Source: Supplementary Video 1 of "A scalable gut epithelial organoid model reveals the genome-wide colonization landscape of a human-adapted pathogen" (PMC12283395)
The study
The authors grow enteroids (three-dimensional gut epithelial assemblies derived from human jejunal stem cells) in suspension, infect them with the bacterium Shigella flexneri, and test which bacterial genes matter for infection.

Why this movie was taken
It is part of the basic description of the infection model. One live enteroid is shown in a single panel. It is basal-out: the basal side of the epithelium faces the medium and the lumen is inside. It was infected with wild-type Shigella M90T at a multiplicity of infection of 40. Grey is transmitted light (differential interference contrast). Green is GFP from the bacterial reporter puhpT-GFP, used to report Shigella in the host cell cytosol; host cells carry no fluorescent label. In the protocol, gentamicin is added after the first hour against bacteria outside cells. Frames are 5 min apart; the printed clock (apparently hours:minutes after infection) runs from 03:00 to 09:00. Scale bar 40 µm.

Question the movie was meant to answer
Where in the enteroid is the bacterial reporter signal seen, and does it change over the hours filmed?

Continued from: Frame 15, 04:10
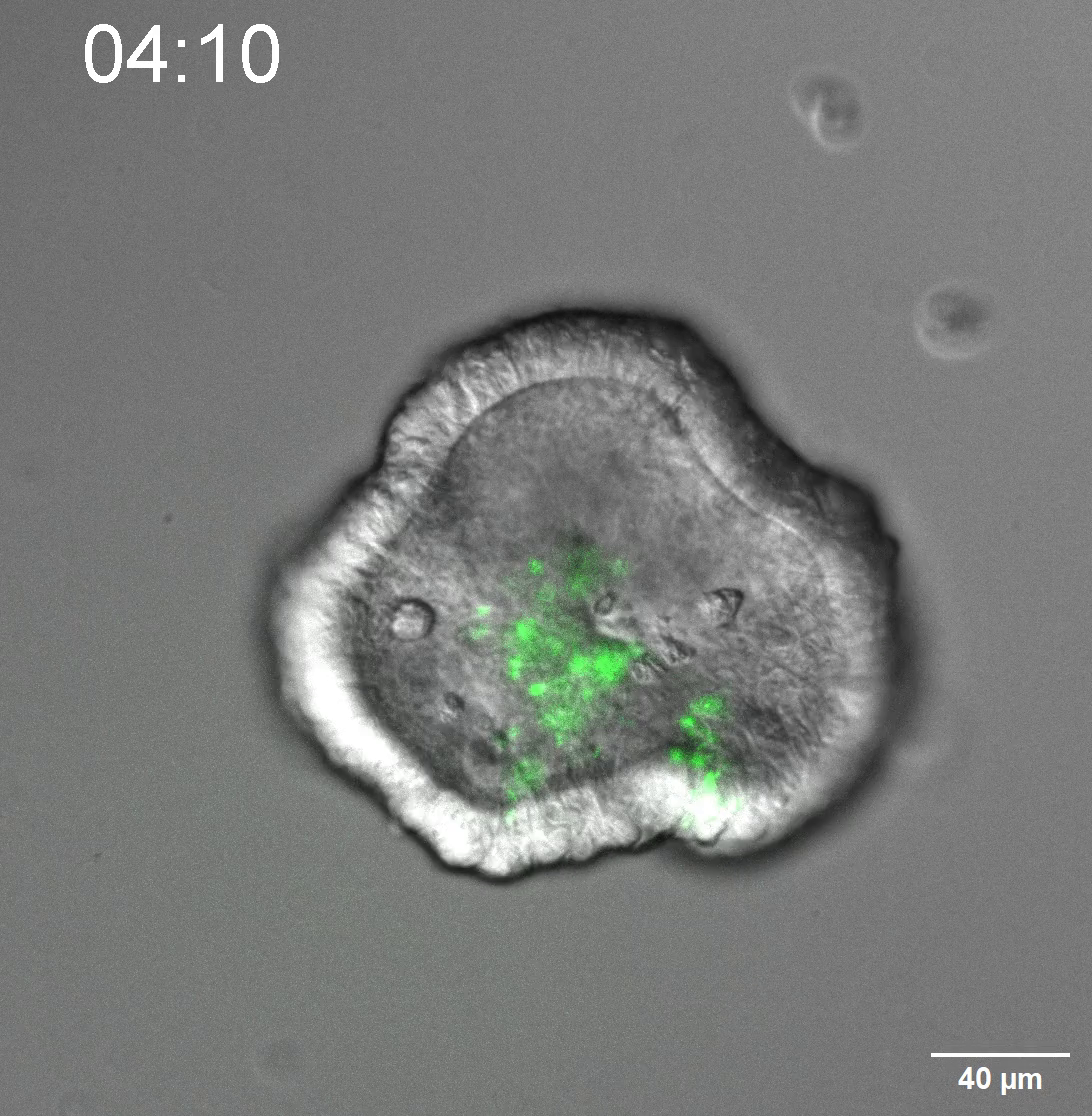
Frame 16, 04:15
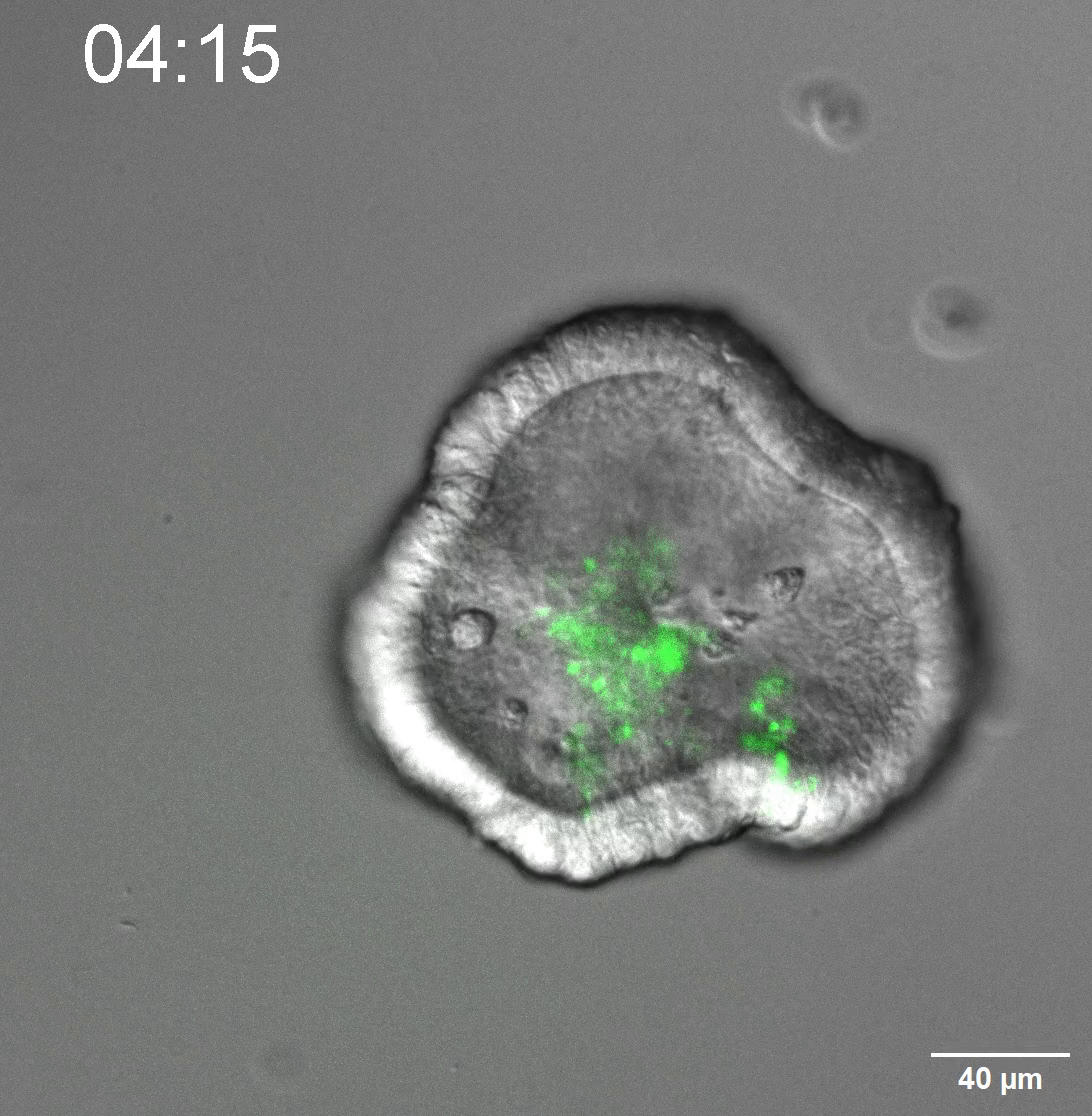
The infection stays in the same cells or cell groups over these five minutes, with no convincing advance into the unlabelled half. The enteroid drifts nearly 20 µm and turns slightly further, and the central patch, the fold chain and the streak at the left end of the lower wall again travel with the round body and refractile debris.

The clearest local change is at the brightest focus, where bacteria now form a compact, intense mass about 10 µm across beside the granular material. That could be one enterocyte densely packed with replicating bacteria, or an infected cell rounding up before extrusion, but five minutes is too short for much growth and refocusing could concentrate the signal. On the side of the centre facing the round body, separate spots blur into a band, which short-range bacterial movement or the same tilt could produce. Bacteria at the fold still overlap the wall, which remains continuous.

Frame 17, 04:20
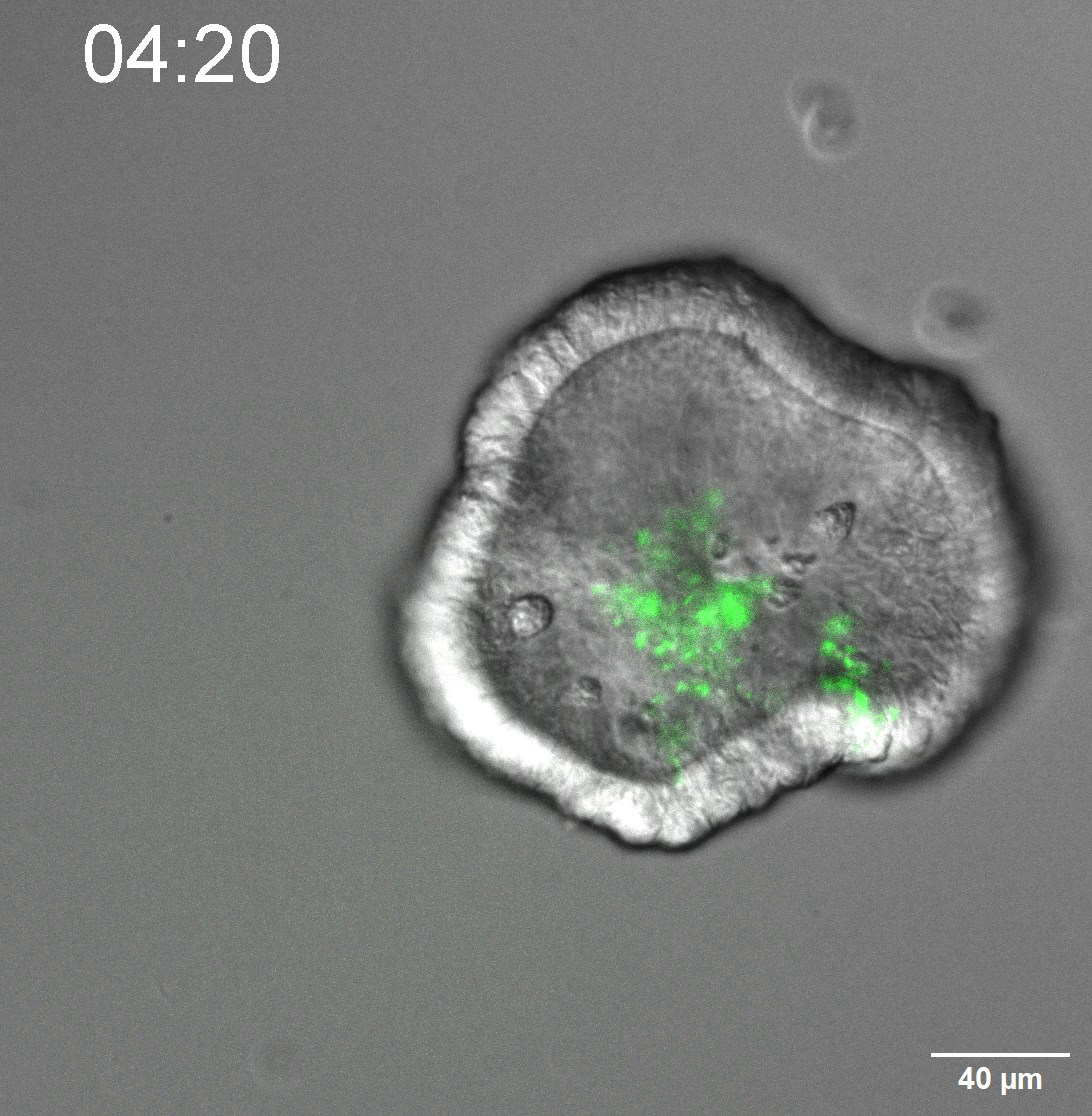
The infection holds its pattern again, with no new site and no visible signal in the opposite half of the epithelium. The enteroid drifts about 20 µm and turns by several degrees, carrying the central patch, the fold chain and the streak at the lower wall with it.

The compact bacterial mass beside the granular material keeps its size and brightness through this turn. That makes a momentary focus effect less likely and fits a densely colonized cell, still attached or shed but held in place. On the side facing the round body, the blurred band of 04:15 separates again into spots, one now a brighter knot about 5 µm wide, so that blurring was probably not lasting bacterial spread. Bacteria between the centre and lower wall also look more discrete. Five minutes allows little replication, and nearby debris sharpens too, so focus could explain much of this. The epithelial wall remains continuous despite the bacterial load.

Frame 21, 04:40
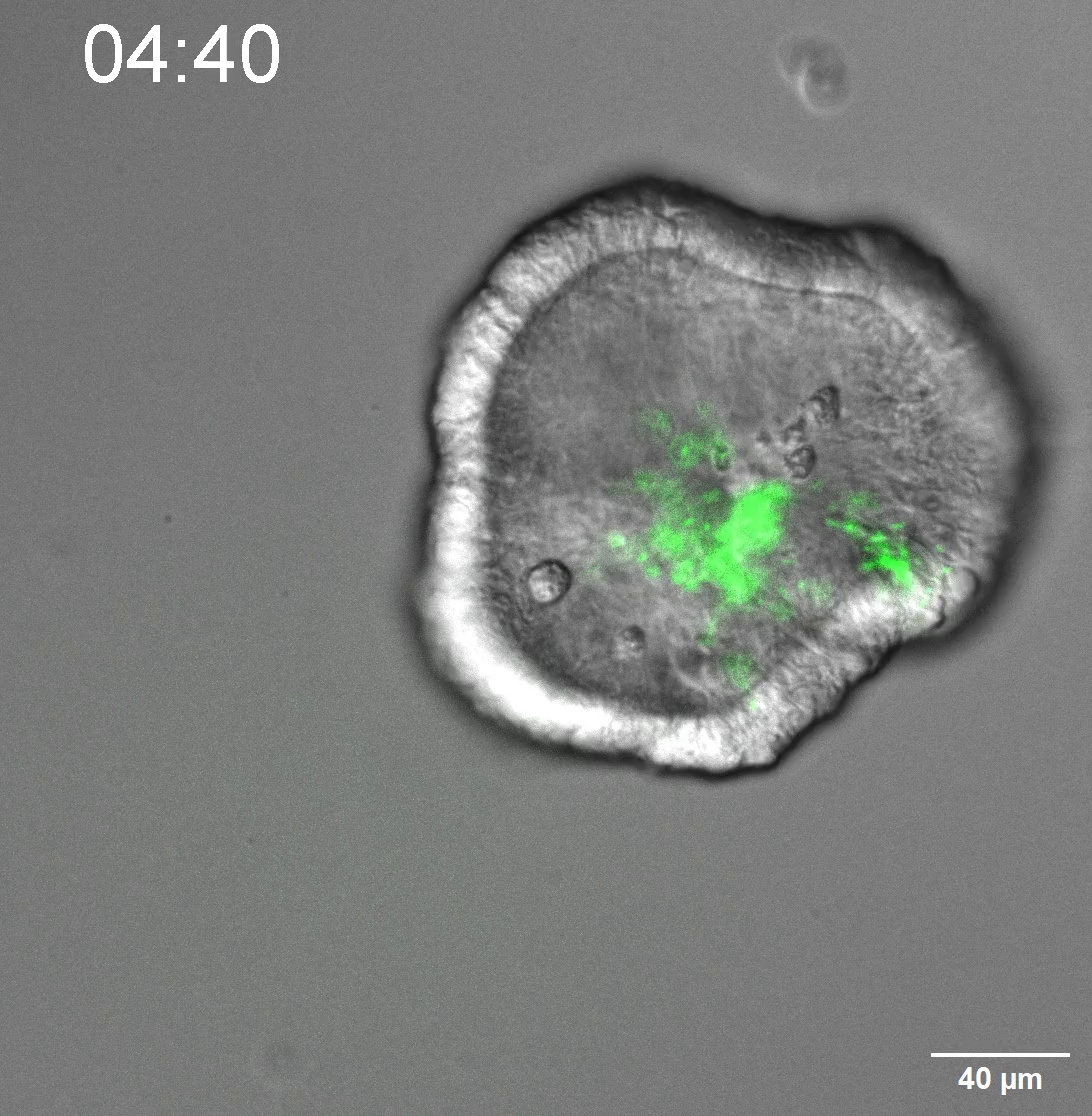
The central infection becomes a dense, continuous mass, growing stepwise over these 20 minutes. At 04:25 the bright focus lengthens beside the granular material; by 04:30 to 04:35 reporter-positive bacteria fill the space between it and the spots toward the lower wall, leaving a body about 35 µm long and 15 µm wide at 04:40. That is larger than one enterocyte viewed end-on, so the earlier single-cell reading probably no longer covers it; several infected cells, or a shed group packed together, fit better.

Half a doubling cannot by itself explain so large an expansion. GFP accumulation, spread into adjacent cells and clustering of infected cells may all contribute, and signal saturation could exaggerate it. Persistence through several frames of turning argues against a brief focus effect.

Faint signal also appears between the centre and fold, possibly short-range spread, while the fold chain becomes more compact and bacteria on the far side stay dim and hazy. The opposite half remains without visible signal, and the wall is continuous.

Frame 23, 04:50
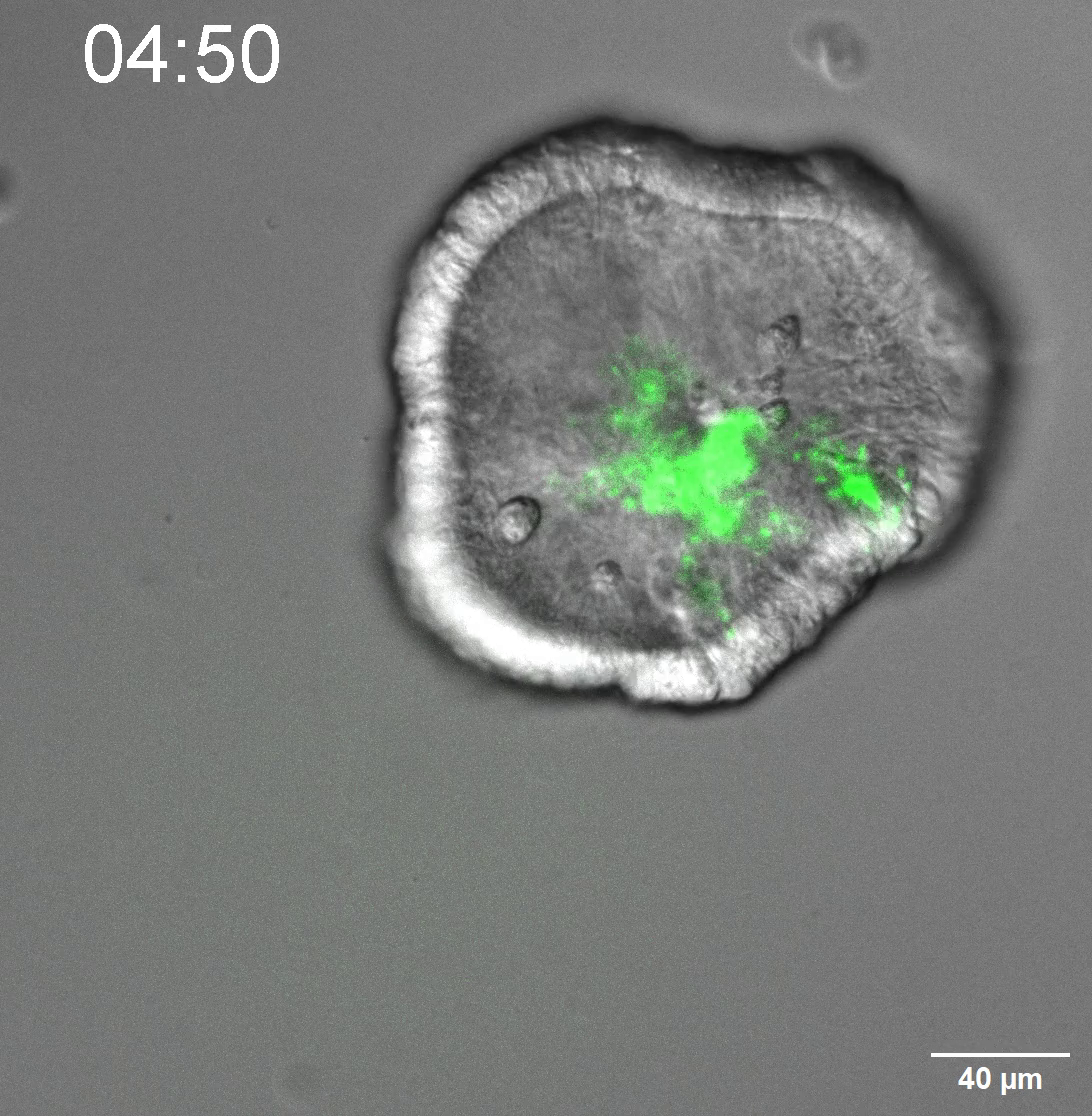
The central infection keeps consolidating through both five-minute steps. Reporter-positive bacteria that were separate spots on the side toward the round body merge into the dense mass, which now has a broad second lobe and spans about 35 µm in both directions. Ten minutes is only a quarter to a third of a typical doubling, so GFP accumulation and bacterial packing in already infected cells probably contribute more than new invasion. Saturation and overlap in depth may also erase gaps.

At the fold, bacteria remain concentrated in one bright focus against the wall, with discrete spots scattered around it. These could be bacteria dispersing by actin-based motility, but individual paths cannot be followed. The faint signal between centre and lower wall persists as a broken streak, so it is not a one-frame effect. On the far side, a ring about 10 µm wide might be bacteria around a nucleus or vacuole, though defocus can also produce rings. The opposite half still lacks visible signal, and the wall remains continuous.

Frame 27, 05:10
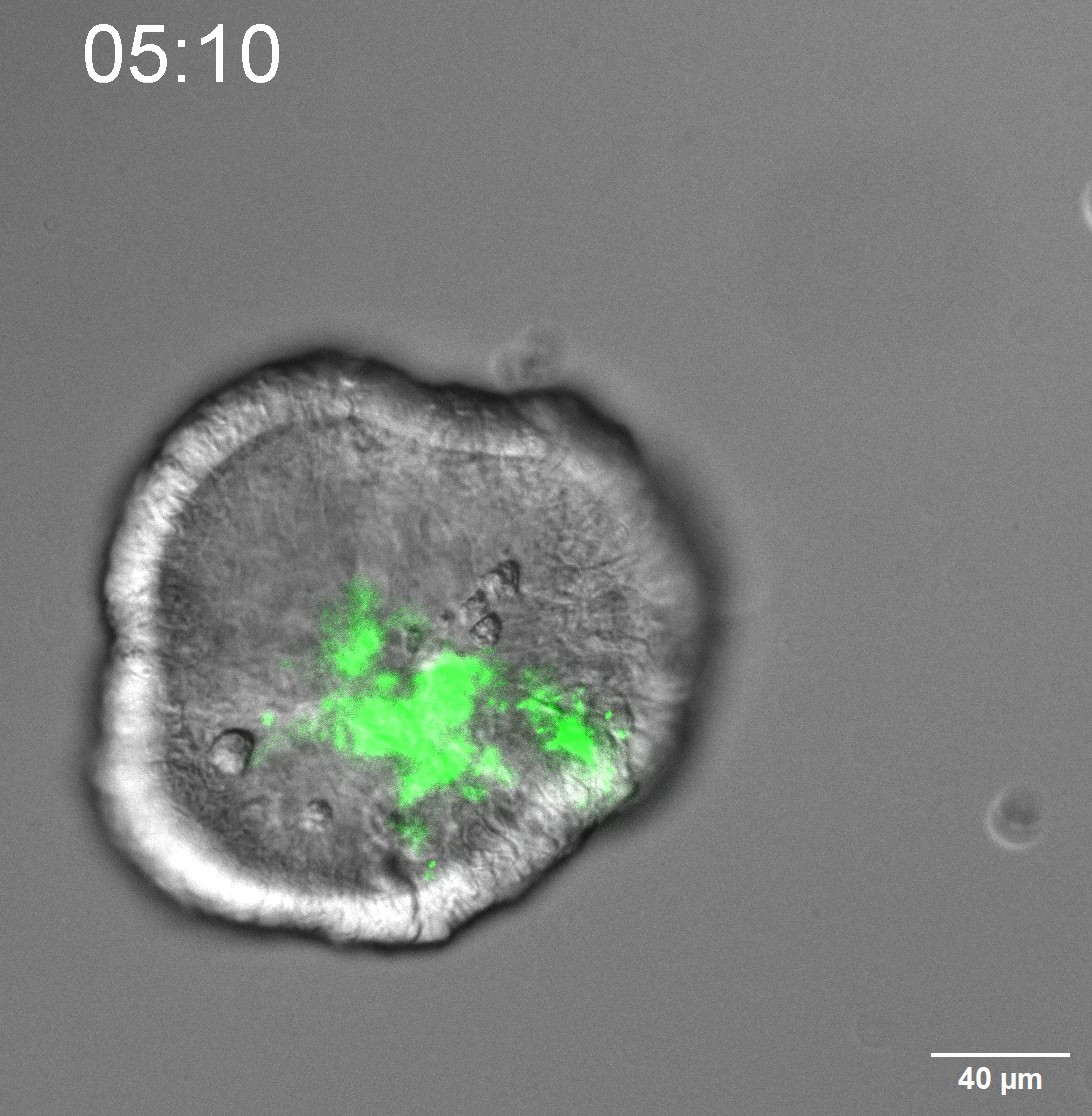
The infection expands at its margins while the central mass keeps filling in. On the far side, the ring of bacteria fills in after 05:00 and is a solid lobe about 15 µm wide by 05:10, almost touching the centre. That fits bacteria packing one or a few enterocytes, though the ring itself may have been partly defocus. The dense centre reaches about 45-50 µm across and takes in spots toward the lower wall. Toward the round body, a separate spot seen from 05:00 persists, with faint signal beside that body by 05:10: probably short-range spread into a neighbouring cell, or a dark bacterium switching on uhpT.

Twenty minutes is about half a doubling, so growth and GFP accumulation probably explain much of the filling, and spread some of the edge.

Between 05:05 and 05:10 the camera field was re-centred: a particle floating beside the enteroid jumps about 120 µm together with it, so the tissue did not travel. The reporter-positive area rises by about 28% in that one step, against about 9% over the preceding 15 minutes, so part of the apparent growth at 05:10 may come from changed illumination or focus. The opposite half still lacks visible signal, and the wall stays continuous.

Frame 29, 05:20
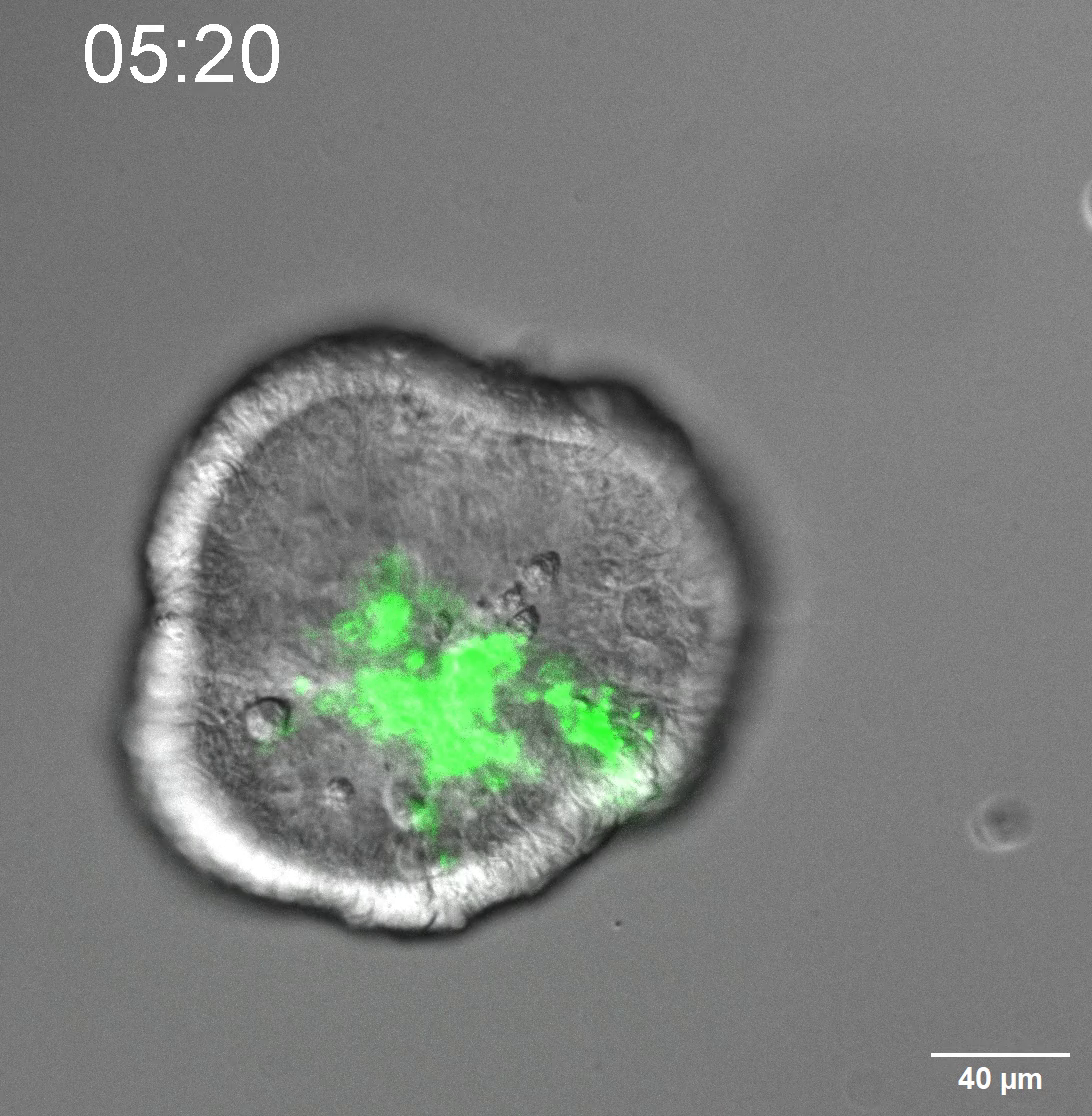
The infection keeps thickening, and small satellite foci are building at its margins. Toward the round body, a cluster of bacteria about 5-8 µm wide becomes distinct by 05:15 and persists at 05:20, between the earlier separate spot and the central mass. On the far side, haze beside the main lobe resolves into a second small cluster by 05:20, while bacteria in the group near the lower wall brighten next to a rounded outline, perhaps a swollen or rounding cell.

Such satellites fit a few bacteria passing into neighbouring enterocytes and then multiplying, but bacteria already there could be accumulating GFP, and refocusing could sharpen them. Ten minutes allows little replication, so the smoother lower edge of the centre probably reflects accumulating signal and packing more than new invasion. Spots narrow the gap between centre and fold without closing it. The opposite half still lacks visible signal, and the wall remains continuous.

